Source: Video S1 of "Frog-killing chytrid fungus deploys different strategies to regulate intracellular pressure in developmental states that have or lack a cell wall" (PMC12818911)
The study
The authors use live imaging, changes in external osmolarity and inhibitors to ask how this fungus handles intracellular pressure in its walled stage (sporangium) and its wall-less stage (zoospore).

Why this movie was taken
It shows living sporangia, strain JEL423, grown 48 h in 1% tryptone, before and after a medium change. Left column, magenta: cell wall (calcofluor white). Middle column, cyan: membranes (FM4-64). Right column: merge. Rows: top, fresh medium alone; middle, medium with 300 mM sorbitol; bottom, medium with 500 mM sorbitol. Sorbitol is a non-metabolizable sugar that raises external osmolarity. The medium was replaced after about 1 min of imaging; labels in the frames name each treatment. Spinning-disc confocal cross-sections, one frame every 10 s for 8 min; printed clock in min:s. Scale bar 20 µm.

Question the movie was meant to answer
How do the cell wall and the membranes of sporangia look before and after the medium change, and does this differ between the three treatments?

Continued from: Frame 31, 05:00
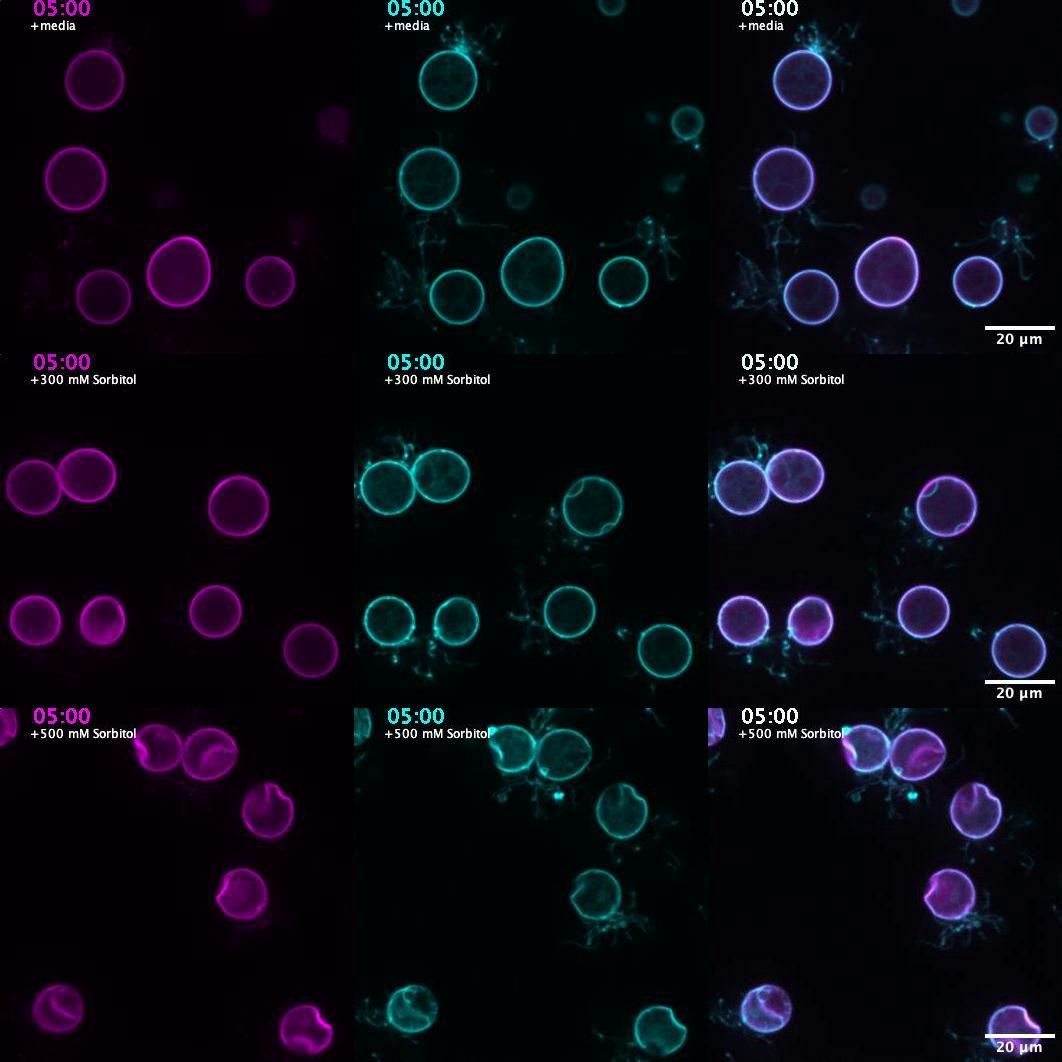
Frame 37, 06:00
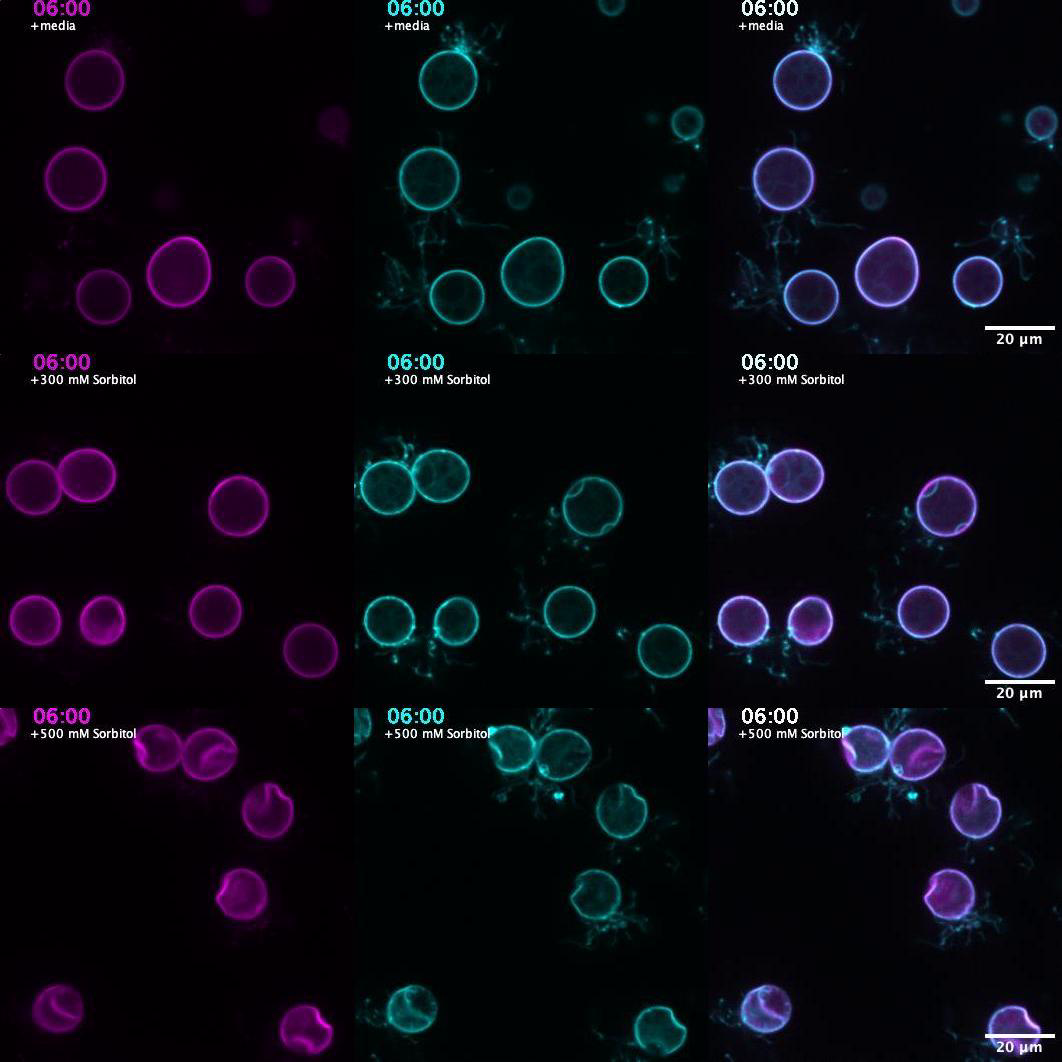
The sporangia hold the volumes they reached by 05:00, while the membrane bump in the collapsed 500 mM cell grows inward. At the edge of the right-hand cell of the touching pair, the FM4-64 bump enlarges into a small pocket with a dimmer centre by about 06:00, still joined to the cell edge in this section. Its steady growth from one spot on the plasma membrane favours local invagination over an organelle drifting into focus. In moss cells, plasma membrane labelled with FM4-64 is taken up as vesicles during plasmolysis [PMC7238208]; a similar removal of surplus membrane is plausible here. The loop beside the fold of another collapsed cell becomes less distinct, which may be its closing, moving or leaving the section.

The 500 mM walls keep the same folds about four minutes after collapsing. Water crosses these cells within tens of seconds, so slow water movement is unlikely to explain the lack of recovery; more probably, the cells have not yet raised their internal solutes enough. Whether they are still alive and able to adjust cannot be judged here.

In the plasmolysed 300 mM cell, the two FM4-64 arcs stay at the same sites under a round calcofluor wall, with no spread. Fresh-medium cells stay unchanged, which argues against dye or light damage as the cause.

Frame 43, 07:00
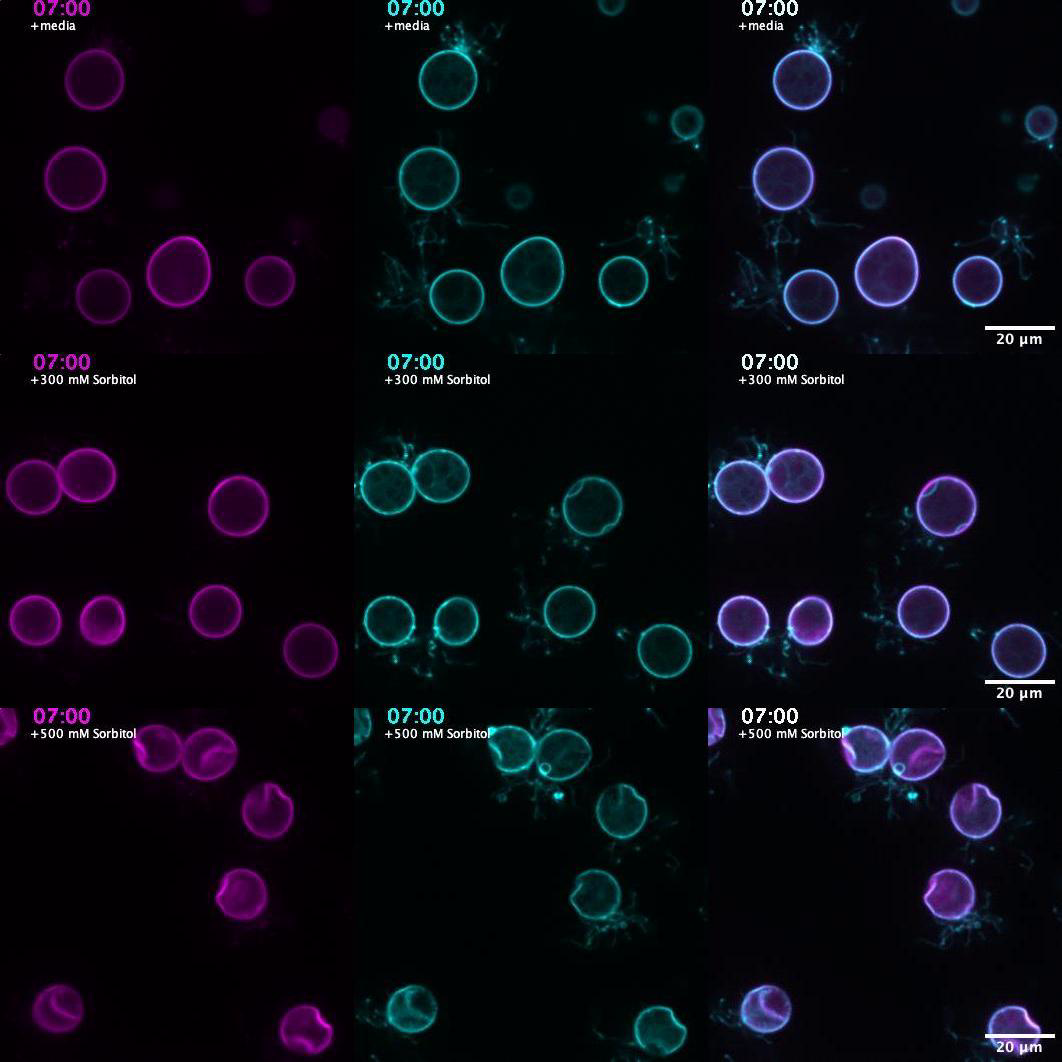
The sporangia keep their overall volumes while membranes at two sites change course. In the collapsed right-hand cell of the 500 mM touching pair, the inward FM4-64 pocket opens out over the minute, with irregular inner contours until about 06:30, into a round, apparently closed ring roughly 3 µm across beside the cell edge. Calcofluor shows no matching ring, so no wall is detectable around it. Its growth out of the plasma membrane over more than two minutes makes an invagination or forming vesicle the likeliest reading, as in the moss uptake mentioned earlier. A single section cannot show whether it is still connected to the surface. One ring is not evidence of zoospore cleavage. The wall folds around it do not relax, so this is not turgor recovery.

In the plasmolysed 300 mM sporangium, both FM4-64 arcs begin to become shallower from about 06:30, while the calcofluor wall keeps its size. The protoplast is probably starting to expand back toward the wall, which would need water to re-enter, although the membrane could also be redistributing without a volume change. The smaller 300 mM cell whose outline had flattened is also rounding out again, mainly in its membrane ring. Fresh-medium cells stay unchanged.

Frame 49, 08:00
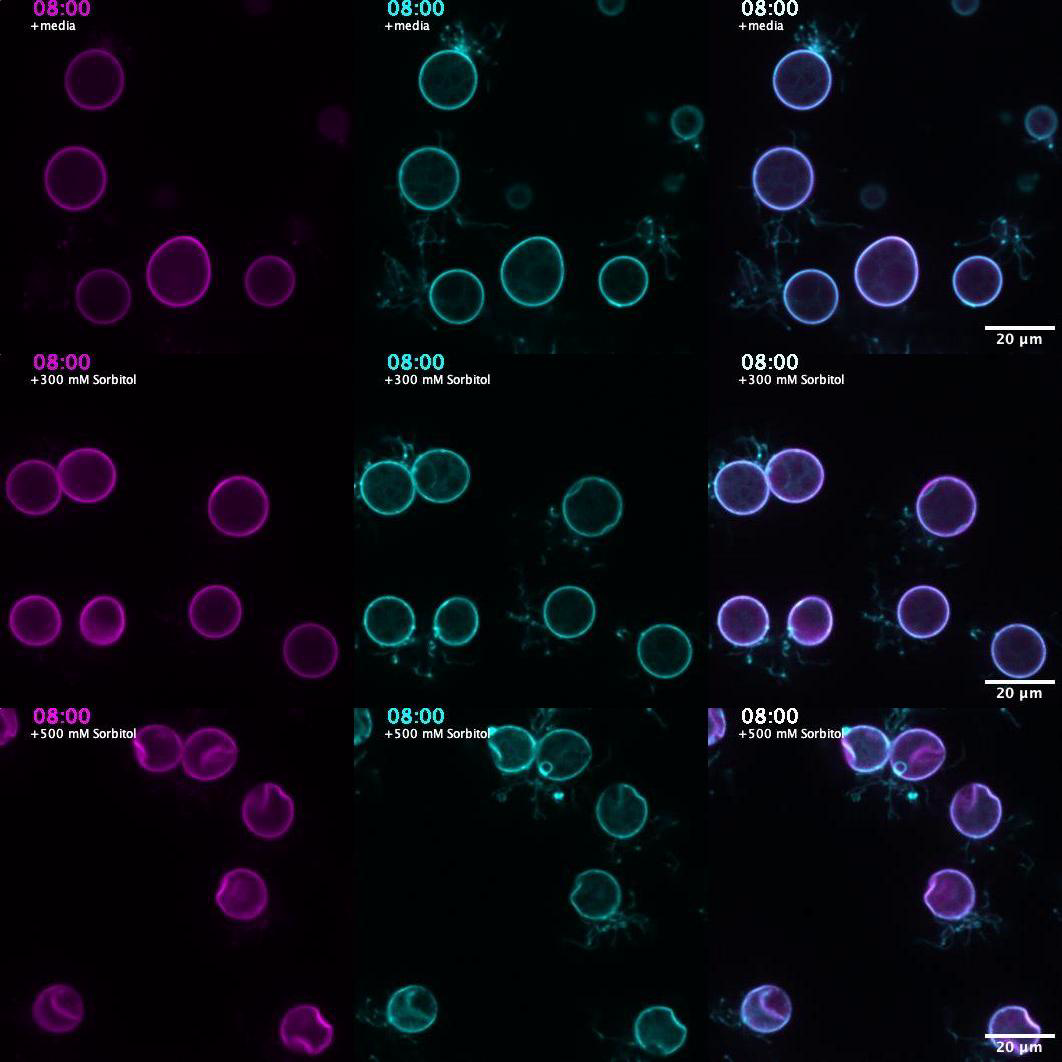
The protoplast of the plasmolysed 300 mM sporangium continues to move back toward its wall. Both inward FM4-64 arcs become steadily shallower at their original sites, reaching about two-thirds and half of their greatest depth, while the calcofluor wall stays round and unchanged in size. Water is probably re-entering as the cell accumulates solutes; yeast, for example, accumulates glycerol under high external osmolarity [PMC4552222]. Neither solutes nor pressure is measured here. A focus change could also make a pocket look shallower, although a gradual change at two sites over about 90 s makes this less likely. Because the wall is not stretching again, any recovery so far refills space inside it without showing restored turgor.

At 500 mM, some dents may soften slightly, but the sectioned areas of the cells do not clearly recover and the walls stay buckled. The small FM4-64 ring persists without a matching wall signal, so it is a lasting membrane pocket or vesicle. Fresh-medium sporangia remain round.

Overall, wall and membrane respond in a dose-dependent way: shrinkage of about 6-9% in diameter with local plasmolysis or gentle flattening in single cells at 300 mM, and joint collapse at 500 mM. This supports turgor at baseline.

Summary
A *Batrachochytrium dendrobatidis* sporangium behaves like a pressurised elastic shell: its cytoplasm probably draws in water by osmosis, and the stretched wall holds it back. From 00:00 to the exchange labelled at 01:20, wall and plasma membrane formed stable, overlapping rings in all groups. Fresh-medium cells then kept their size and shape to 08:00.

In 300 mM sorbitol, cells shrank by roughly 5% in diameter by 02:00 and 6-9% by the end, mostly staying round, as expected if the wall lost its stretch. In one, the membrane pulled inward at two sites from about 02:40, reached its greatest depth by about 05:00, then moved partly back toward the wall from about 06:30. A smaller cell flattened gently in wall and membrane and later rounded out. Another showed brighter FM4-64 and more distinct membranes inside.

In 500 mM, cells shrank by roughly 8-10% while rounded, then buckled from about 01:50. Most were indented by 02:00 and deeply folded by 03:00, with the membrane largely following the wall. The folds persisted to 08:00. From about 04:00 one collapsed cell drew plasma membrane inward into a small ring, complete by 07:00.

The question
The movie answers this clearly for shape. Before exchange (00:00, 01:00), wall and membrane are smooth, matched rings in all groups; the mismatch at 01:10 is a focus shift. Afterwards the treatments differ. Fresh medium causes no visible change (03:00, 06:00, 08:00). With 300 mM, walls are smaller but mostly round, and the membrane separates clearly in one cell (03:00 to 08:00). With 500 mM, walls and membranes fold inward together (02:00 to 08:00).

It answers the question of turgor only partly. Shrinkage of smooth walls supports a wall stretched by pressure at baseline, but pressure is not measured, few cells are shown, and single sections can miss small gaps.

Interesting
1. At 500 mM the wall collapses with the membrane, although sorbitol should pass a porous wall and fill any gap. In plant work, such joint collapse (cytorrhysis) is described for osmolytes too large to pass the wall [PMC4844282]. Here it could mean strong wall-membrane attachment, or a wall that restricts sorbitol entry during fast shrinkage. The joint collapse is clear; the cause is uncertain. Test: compare osmolytes of different sizes, image a fluorescent tracer outside the membrane, and weaken the wall enzymatically.

2. One 300 mM cell's membrane moves back toward its wall from about 06:30. This may be early osmotic adjustment through solute accumulation. Confidence is moderate at best: it is one cell, and focus could contribute. In a longer companion movie from the same study, three of four folded 500 mM sporangia became smooth again between about 40 and 95 min, so collapsed cells can recover shape on a slower scale. Test: longer z-stacks, glycerol measurement, and inhibitors of osmotic signalling.

3. A collapsed 500 mM cell forms a roughly 3 µm FM4-64 ring without calcofluor signal, growing from a spot on the plasma membrane (04:00 to 07:00). A less persistent loop appears beside the fold of another collapsed cell from about 02:30. Surplus plasma membrane may be taken inward, as in plasmolysed moss cells [PMC7238208]. Growth from the edge is clear; closure is not. Test: three-dimensional imaging, an extracellular tracer to see whether the lumen is open to the medium, and return to normal medium to see whether the membrane is reused.

